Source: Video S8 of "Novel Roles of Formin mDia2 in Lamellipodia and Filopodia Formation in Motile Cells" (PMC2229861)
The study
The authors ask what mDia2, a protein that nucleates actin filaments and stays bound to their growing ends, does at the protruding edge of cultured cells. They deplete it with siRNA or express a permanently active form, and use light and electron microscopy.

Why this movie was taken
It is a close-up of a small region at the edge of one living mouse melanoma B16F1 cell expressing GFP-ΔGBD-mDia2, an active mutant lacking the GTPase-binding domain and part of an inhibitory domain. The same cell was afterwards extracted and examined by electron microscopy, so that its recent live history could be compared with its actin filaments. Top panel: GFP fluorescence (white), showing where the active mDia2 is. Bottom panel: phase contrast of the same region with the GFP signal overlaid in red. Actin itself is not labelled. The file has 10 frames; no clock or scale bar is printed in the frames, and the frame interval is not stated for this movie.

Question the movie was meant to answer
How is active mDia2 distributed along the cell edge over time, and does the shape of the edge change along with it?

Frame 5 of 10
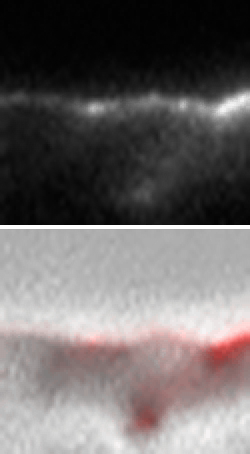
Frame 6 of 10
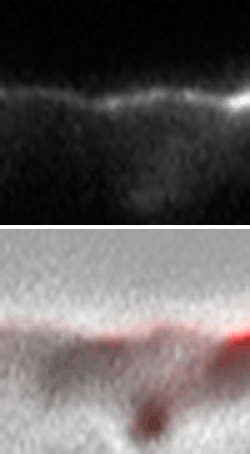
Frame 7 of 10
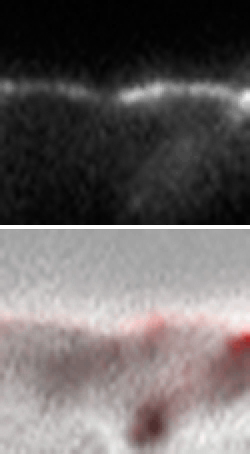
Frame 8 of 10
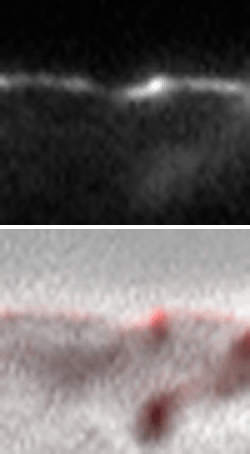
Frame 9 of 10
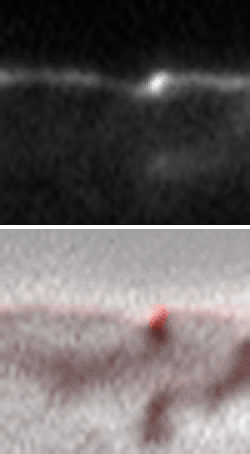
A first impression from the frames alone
The focus forms at a nearly stationary edge site that existed before the travelling cluster arrived. Frames: a weak mDia2 patch sits near the bow crest from about frame 5-6 and hardly moves afterwards. The compact cluster on the same edge keeps travelling until about frame 7. In frame 8 the brightest point is at the stationary site and the signal behind it has shrunk to a tail. Inference: a moving pool was captured by a fixed seed, rather than one cluster stopping by itself. Two speeds on neighbouring stretches of one edge argue against a single sideways-moving ruffle or uniform wave as the whole explanation. The seed could be a filament bundle already perpendicular to the edge, which would have no sideways drift. Exchange through the cytoplasm could still mimic capture.

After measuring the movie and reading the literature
Moving formin patch merges into slower edge spot
In one event in one cell, a bright patch of active mDia2 slid along the cell edge and merged with a fainter, much slower spot just ahead of it, and the bright dot that became a new filopodium tip formed there.

The tests that would decide the mechanism, marking cluster molecules and imaging actin before the merger, cannot be run on these files. What follows is one event in one cell: clear in one of two close-up filopodia, with no repeat in another cell.

A filopodium here begins as a line of active mDia2 that shrinks to a dot. The first reader proposed that the dot formed at a spot that already existed and captured a cluster sliding towards it.

The kinematics hold. The cluster moves right from x=38 to x=135 in frames 1-7, at 15.6 px per 10 s frame. A second peak lies at 152, 152, 156, 155, 156 and 160 in frames 5-10, a drift of 1.5 px per frame. In frame 7 both are present. From frame 8 there is one focus at the slow position, with a tail behind it. S7, the same cell at lower magnification, shows the same two slopes. Stage drift is too small to make the cluster's track, though it is comparable to the site's own small shift.

Several measurements limit this. The early patch is weak, and comparable bumps did not become this focus. Its nearest predecessor in frame 4 was at 135, so it was slow rather than fixed. The bow's crest moves on to 189 by frame 9. In S7 several foci brighten together at frame 8, so a small focus or scaling change may exaggerate how suddenly the dot appears.

The seed interpretation is weaker. After the peak stops, the left boundary of the band keeps advancing at about 10 px per frame, as a line shrinking from one side would. Phase contrast shows a dark knob only from about frame 7. The electron micrograph shows partly bundled filaments at the 0:50 position and unbundled ones at 0:00, which suits bundling just starting but cannot exclude an early seed. Rescaled intensities suggest the site gains about what the stretch behind loses, but that calibration is unreliable at frame 8. In S9, from the same cell, the focus is a continuously drifting track with no waiting spot. I favour asymmetric convergence onto a nascent bundling site (inference, about 60%) over capture by a seed (about 20%).

The paper shows this event in Fig 8D-E and 8H as condensation of a line into a dot, and sideways movement and fusion of filopodia in Fig S5. I found no mention of the two speeds. Sideways gathering at an earlier site is known for myosin X (PMC5651867), and fusion of drifting bundles in fibroblasts (PMC7296148). What is left is a small extra detail of a known process.

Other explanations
1. Capture of the moving pool by a pre-existing seed (the reader's view), about 20%. For: the slow peak precedes the merger; with S8 rescaled to S7 units the site gains 192 to 348 in frames 6-10 while the stretch behind it falls 428 to 292, sum 983-1056. Against: that budget is weak, because template scale and offset jump at frame 8, correlation is about 0.9, S7 background rises 1.7 to 13, and S7 foci brighten together at frame 8. Also against: similar bumps did not become this focus; no bundle is seen in phase before frame 7; S9 has no such site; in Fig 8H the bundle appears by eye to lean to the right rather than stand perpendicular.

2. The cluster stopping by itself, with the weak bump a coincidence, about 13%. For: other foci also slow as they condense (S7 polar track 569 to 594). Against: two peaks in frame 7.

3. One uniform travelling wave or ruffle, about 4%. Against: tenfold difference in speed on neighbouring stretches. For: the trailing boundary and edge notch keep moving, like a wave.

4. Exchange through the cytoplasm, compatible with all of these and not testable here.

5. Artefact of drift, focus or scaling for the position result, about 3%. It remains open for the sudden brightening at frame 8.

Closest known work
Nearest: PMC5651867 (opened in passages). Myosin X moves sideways along the leading edge and gathers at sites where actin, Arp2/3, vinculin and integrin had accumulated first, then filopodia start; two puncta are shown fusing. Same: sideways supply to an earlier site. Differs: a motor protein, and the site is marked by other proteins.

PMC2229861 (source, read in passages and from two offsets): same event, reported as line-to-dot condensation.

PMC7296148 (opened in passages): laterally drifting actin bundles collide and fuse like a zipper in fibroblasts. Differs: already formed bundles, no mDia2.

Svitkina 2003, the reference for convergent elongation, could not be opened; known only through the source and PMC7296148. Other hits were seen as abstracts only.

Left as new: in one event, for active mDia2, a speed difference between a moving part and a slow part of the condensing line.

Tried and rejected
Stage drift as the cause of the cluster's motion: too small. Saturation: none found. A moving membrane bow carrying the spot: the crest moves on while the spot stays. The whole texture ahead of the cluster as one slow object: it moves 6-11 px/frame before merging, so only the 152-156 peak is slow. An intensity budget as proof of transfer: calibration too uncertain. Repeat in S9: continuous track, no fixed precursor. Refocusing at frame 8: not fully excluded; phase sharpness is steady (3.76 to 3.80) but S7 edge contrast rises and edges narrow slightly.

